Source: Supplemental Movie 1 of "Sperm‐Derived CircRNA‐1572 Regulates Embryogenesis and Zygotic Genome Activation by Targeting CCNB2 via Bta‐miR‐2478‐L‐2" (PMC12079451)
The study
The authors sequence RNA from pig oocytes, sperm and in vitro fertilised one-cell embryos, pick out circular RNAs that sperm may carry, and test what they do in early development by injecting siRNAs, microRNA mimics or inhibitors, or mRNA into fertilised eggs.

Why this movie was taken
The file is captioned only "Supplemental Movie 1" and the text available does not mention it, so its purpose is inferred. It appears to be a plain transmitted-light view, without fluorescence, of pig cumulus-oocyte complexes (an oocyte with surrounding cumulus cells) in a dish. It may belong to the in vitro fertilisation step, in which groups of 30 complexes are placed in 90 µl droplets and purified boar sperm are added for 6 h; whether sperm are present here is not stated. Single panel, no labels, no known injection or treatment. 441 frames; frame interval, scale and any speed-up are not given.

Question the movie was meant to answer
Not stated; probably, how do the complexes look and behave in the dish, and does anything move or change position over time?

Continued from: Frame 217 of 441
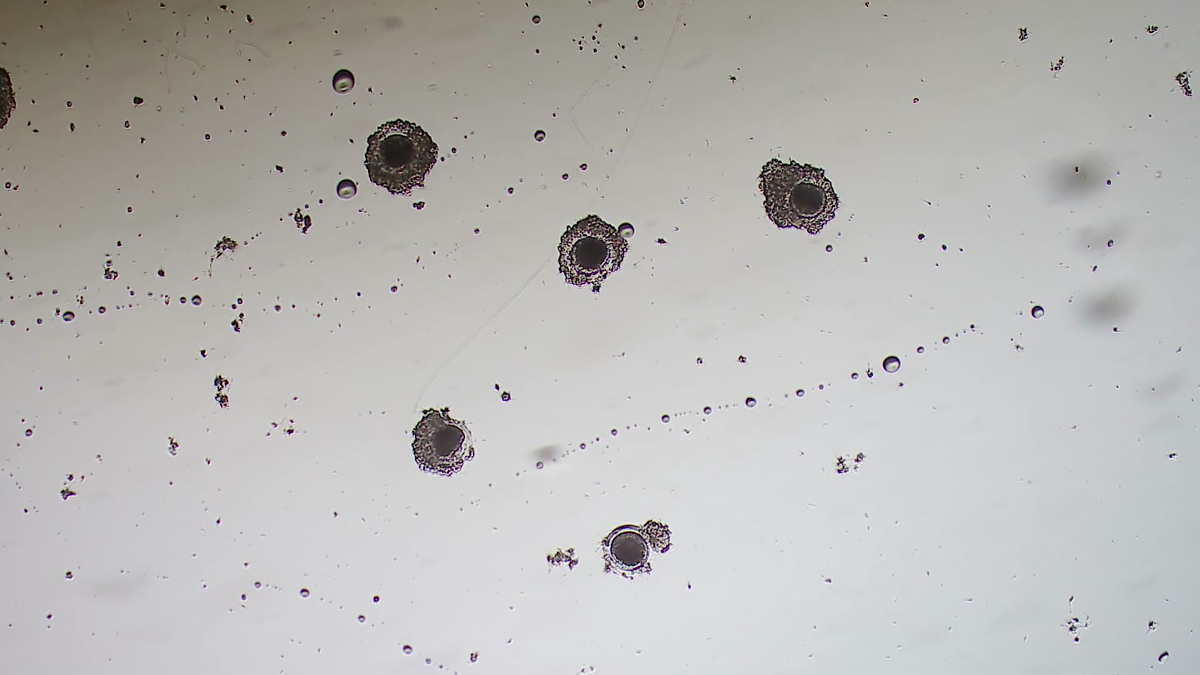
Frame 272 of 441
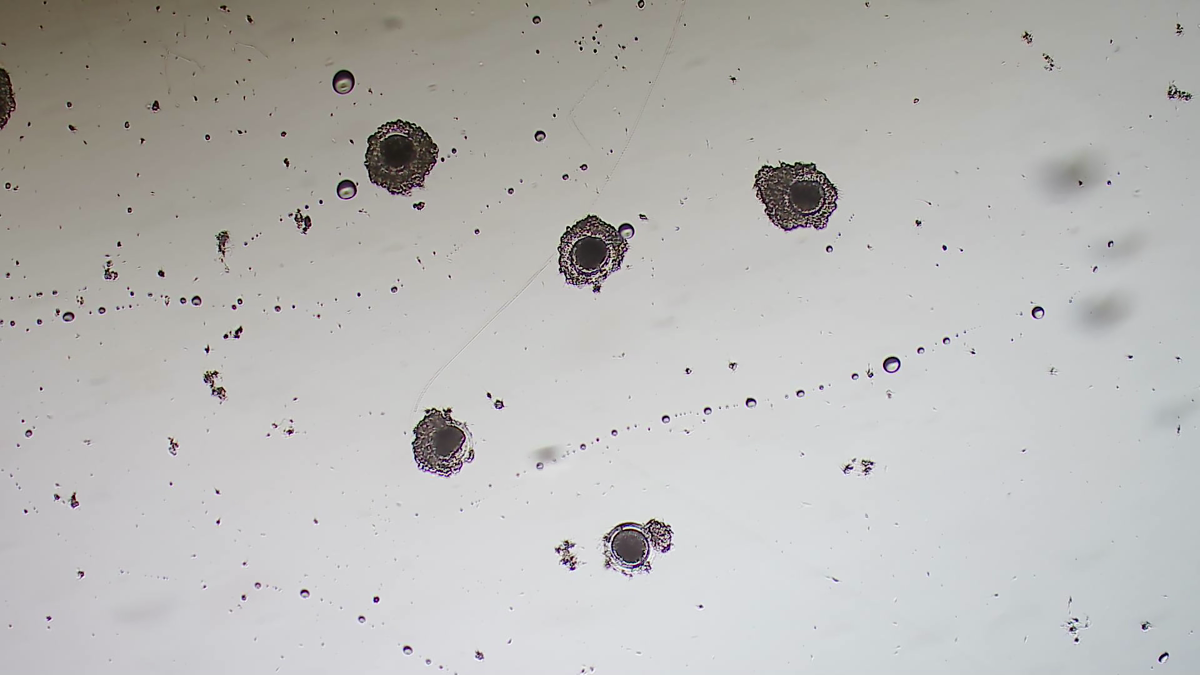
Loose, tail-fringed clumps across the dish are still being turned counterclockwise, each at its own rate. The pair to the right of the nearly denuded oocyte goes steadily through roughly 160 degrees, so its members swap places again, while the left clump turns about 110 degrees, from level to near upright. Two clumps among the complexes farther left and one at the far right also appear to tilt counterclockwise.

Two small bodies above the lower droplet row, each fringed by several hairs, curve counterclockwise side by side and spin as they go. They happen to move nearly in parallel here, but swimmers elsewhere head in all directions, so a shared flow is not needed to explain them. Clusters of sperm joined by their heads, pushing slightly off-centre, would curve like this.

The sperm bundle that approached the central complex swims on past the droplet on its edge, without attaching. The upper-right complex rotates by about 15 degrees and the nearly denuded one by a few degrees the other way; the other large complexes barely move. Oocytes remain uncleaved and the cumulus unexpanded.

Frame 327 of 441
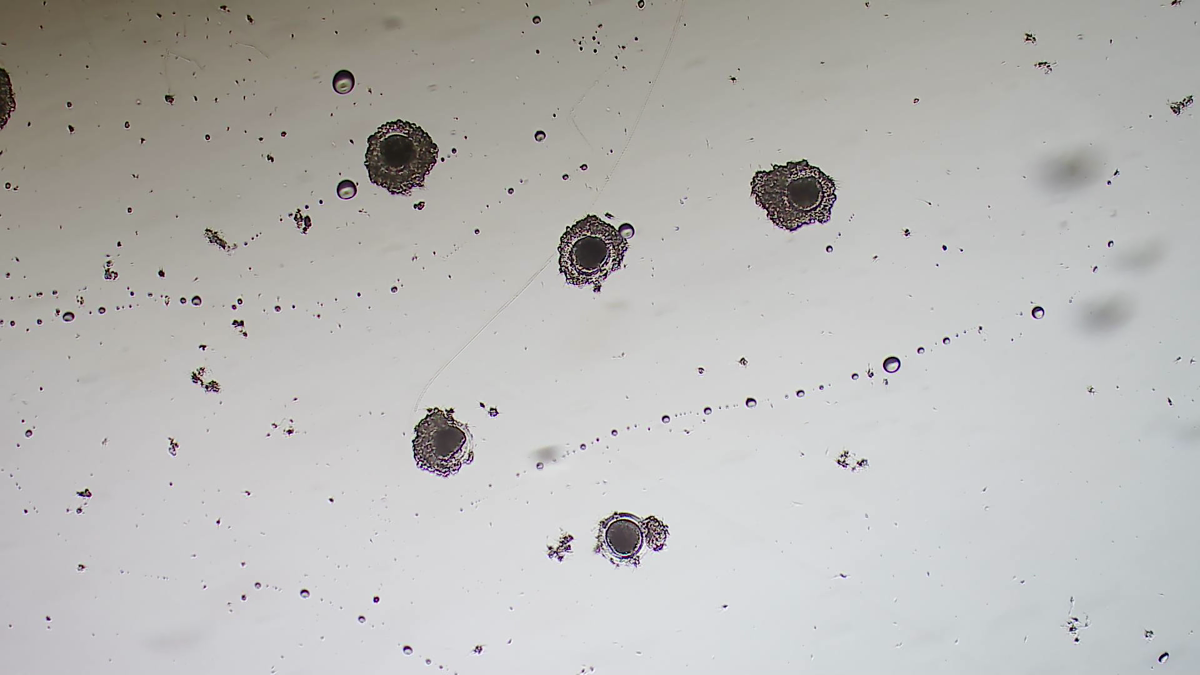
The sperm tails keep driving the loose clumps counterclockwise. The pair to the right of the nearly denuded oocyte passes through upright and almost completes another half turn at a steady pace. The left clump turns from near upright through level to an upward slant, again more slowly. Clumps on both sides of the dish tilt the same way, and the upper-right complex creeps round with them by about 10 degrees.

The denuded oocyte drifts by about a fifth of its width and turns roughly 13 degrees clockwise, carrying its cumulus clump and zona fragments round as one piece. The shared sense is therefore not universal. Other work allows for this: a minority of sperm-bound mouse eggs, and about 15% in simulation, turn clockwise when the sperm happen to sit unevenly (PMC5335560). Hairs along this oocyte's exposed zona look like attached sperm, though binding itself cannot be judged.

The sperm bundle near the central complex skirts its upper edge, with its dense end leading and its hairs trailing. Oocytes remain uncleaved and the cumulus unexpanded.

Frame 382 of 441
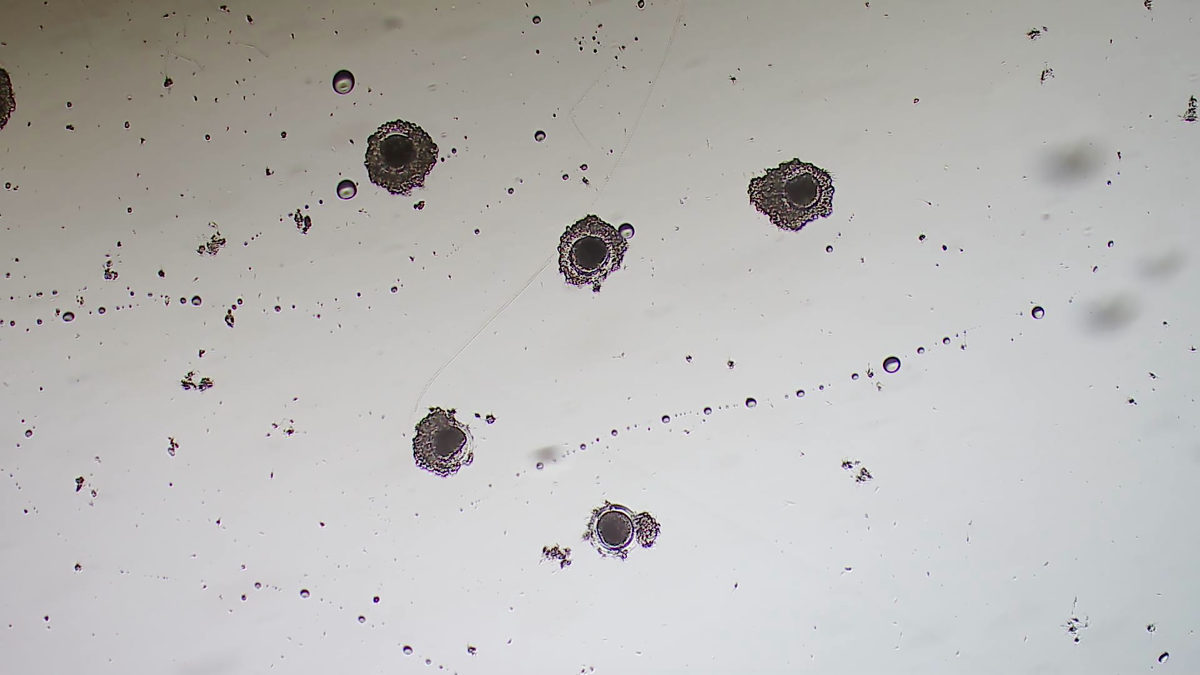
The small free bodies are propelled one by one, as sperm or sperm clusters would be, rather than carried by a common flow. Two of them above the lower droplet row each follow a counterclockwise arc, but out of step: one rises and then heads left, while its neighbour heads left and then sinks. Both bristle with short hairs that rotate with the body. Off-centre pushing by several attached, beating tails would make a cluster curve and spin like this.

The pair right of the nearly denuded oocyte turns steadily counterclockwise by nearly 160 degrees, and the left clump by about 115. Clumps on the far left and far right also turn counterclockwise, as does the upper-right complex, by about 12 degrees. The denuded oocyte shifts about a quarter of its width and turns perhaps 8 to 10 degrees further clockwise.

The sperm bundle at the central complex swims off its upper edge, dense end first and hairs behind, so it did not bind there. Other bodies with hairs stay fixed on the cumulus and zona surfaces. Oocytes remain uncleaved and the cumulus unexpanded.

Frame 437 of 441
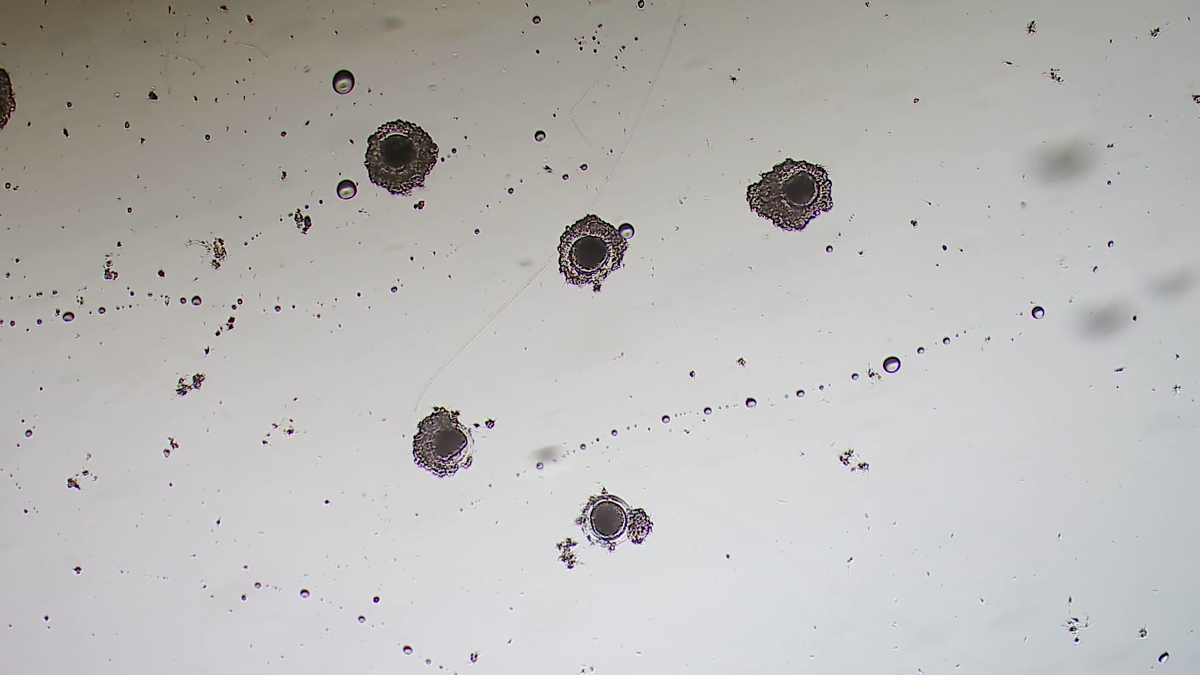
Each loose body is still driven from close by, and the two sperm clusters above the lower droplet row continue their small loops. One sinks, turns and rises close to where it began; its neighbour sinks and swings back, also counterclockwise but out of step. Each loop is much smaller than the gap between them, which fits off-centre pushing by their own tails and not one current.

The pair right of the nearly denuded oocyte makes about another half turn counterclockwise, and the left clump about 115 degrees. The denuded oocyte drifts about a fifth of its width, while its cumulus clump and a fragment on its upper edge both swing roughly 10 degrees clockwise, so the complex turns as a whole. The lower-left complex also creeps clockwise, by about 5 degrees, while the upper-right one goes on counterclockwise by about 10. Net turning probably depends on where on each complex the sperm sit.

The blurred bodies at the far right drift in different directions, arguing against a uniform current. Oocytes remain uncleaved and the cumulus unexpanded.

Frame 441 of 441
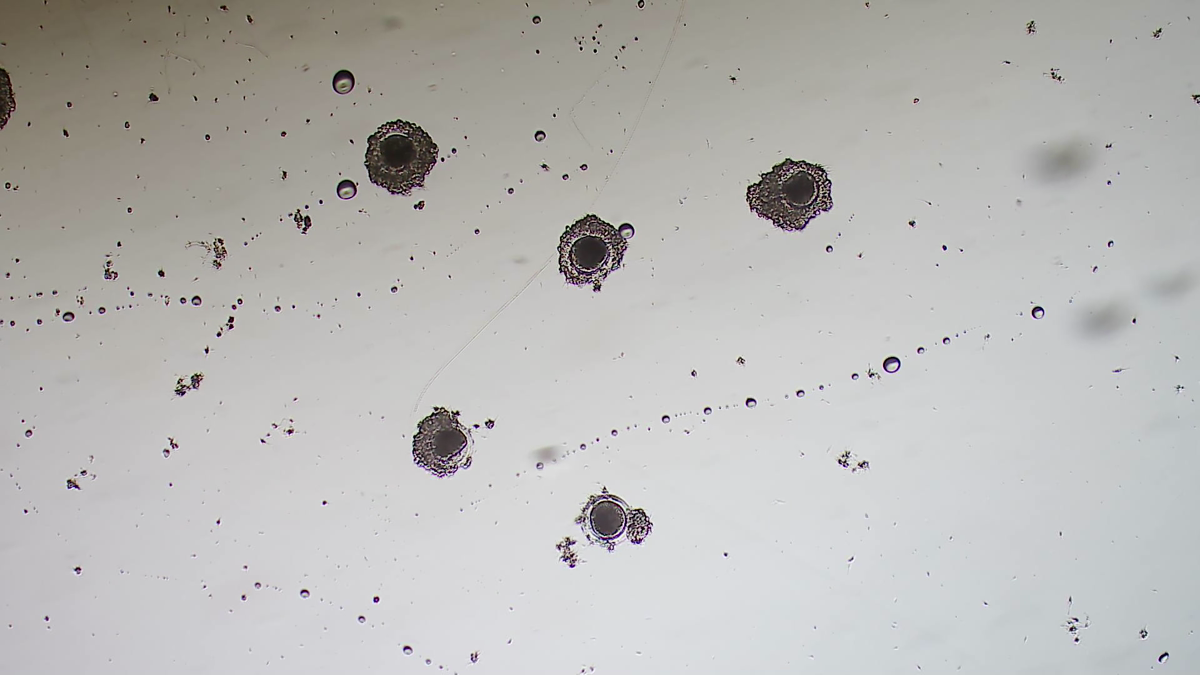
The system barely changes over these four frames, as expected if the clumps keep turning at their slow, steady rate. The tail-fringed pair to the right of the nearly denuded oocyte turns by roughly 12 degrees counterclockwise, matching its long-run 3 degrees per frame, and the left clump by about 5. The denuded oocyte shows no clear turn. The two sperm clusters above the lower droplet row edge in opposite directions while the droplets hold still, so they are not being carried together.

Across the movie, swimming tailed bodies, bristling clumps and small out-of-step loops make sperm the best-supported motor. The evidence is the tails and the way the bodies swim; heads and single beats are below the resolution, so counts and binding sites cannot be given. The oocytes end uncleaved, although the one in the lower-left complex looks angular, and the cumulus shows no expansion. The movie thus documents active sperm among the complexes without showing whether fertilisation occurred.

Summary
A pig cumulus-oocyte complex pairs an oocyte with cumulus cells that support it, and that sperm must pass before binding the zona pellucida. Most focused complexes keep compact cumulus, while one is nearly denuded. Throughout the movie (no time scale is given), dozens of small tailed bodies, very probably sperm and small sperm clusters, swim along separate paths. Most paths curve counterclockwise, and net headings point all ways. Loose clumps bristling with fine hairs, either sperm agglutinates or cumulus cells coated with sperm, are spun by a lasting driver. The pair right of the nearly denuded oocyte makes about three and a half counterclockwise turns at a nearly constant 3 degrees per frame. The whole field slides around frames 73–110, a dish or camera disturbance, but the turning outlasts it. The upper-right complex also rotates steadily, by about 90 degrees counterclockwise in all. The nearly denuded oocyte drifts about its own width and turns about 45 degrees clockwise, mostly after frame 107, and the lower-left complex creeps about 33 degrees clockwise. Attached, beating sperm explain this best, although single beats and heads are not resolved. Oocytes remain uncleaved and cumulus unexpanded through frame 441.

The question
The movie answers the probable question largely. It shows how the complexes look: dark oocytes, mostly in compact cumulus (frame 1), with no visible expansion or cleavage by frame 441. It also shows that things move independently: sperm-like bodies swim, fringed clumps spin, and complexes rotate in different senses (frames 1, 107, 327 and 441), while the upper-left complex and the droplets stay fixed. The shared slide around frames 73–110 is not biological. The tails and swimming make it very likely that this is the fertilisation step. The movie does not show whether sperm are bound to the zona, or whether any egg is mature or fertilised. It cannot test the study's circular RNA question.

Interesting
1. Free swimmers and loose clumps mostly turn counterclockwise. In mouse IVF, 32 of 38 eggs did so, explained by the handed tail beat beside the dish floor (PMC5335560). The turning is certain and sperm as the motor very likely; that this mechanism holds for boar sperm is a guess. Compare dishes with motile and immobilised sperm, film tail beats at high speed, and float complexes to the upper surface, where the sense should reverse.

2. The nearly denuded and lower-left complexes turn clockwise, while the upper-right one turns counterclockwise. Sperm number, attachment site or cumulus drag could set each complex's motion. I am sure of the rotations, but not of their cause. Image bound sperm at high magnification and correlate their positions with torque, before and after removing cumulus.

3. Many sperm seem to be tied up in clumps. Capacitating boar sperm are known to form rosette agglutinates, which can leave fewer free sperm for fertilisation (PMC11911929). Whether these clumps are pure sperm or sperm on cumulus cells is unknown. Stain DNA and a cumulus marker, count free and clumped sperm, and relate the counts to penetration, checking each egg's maturity and pronuclei.

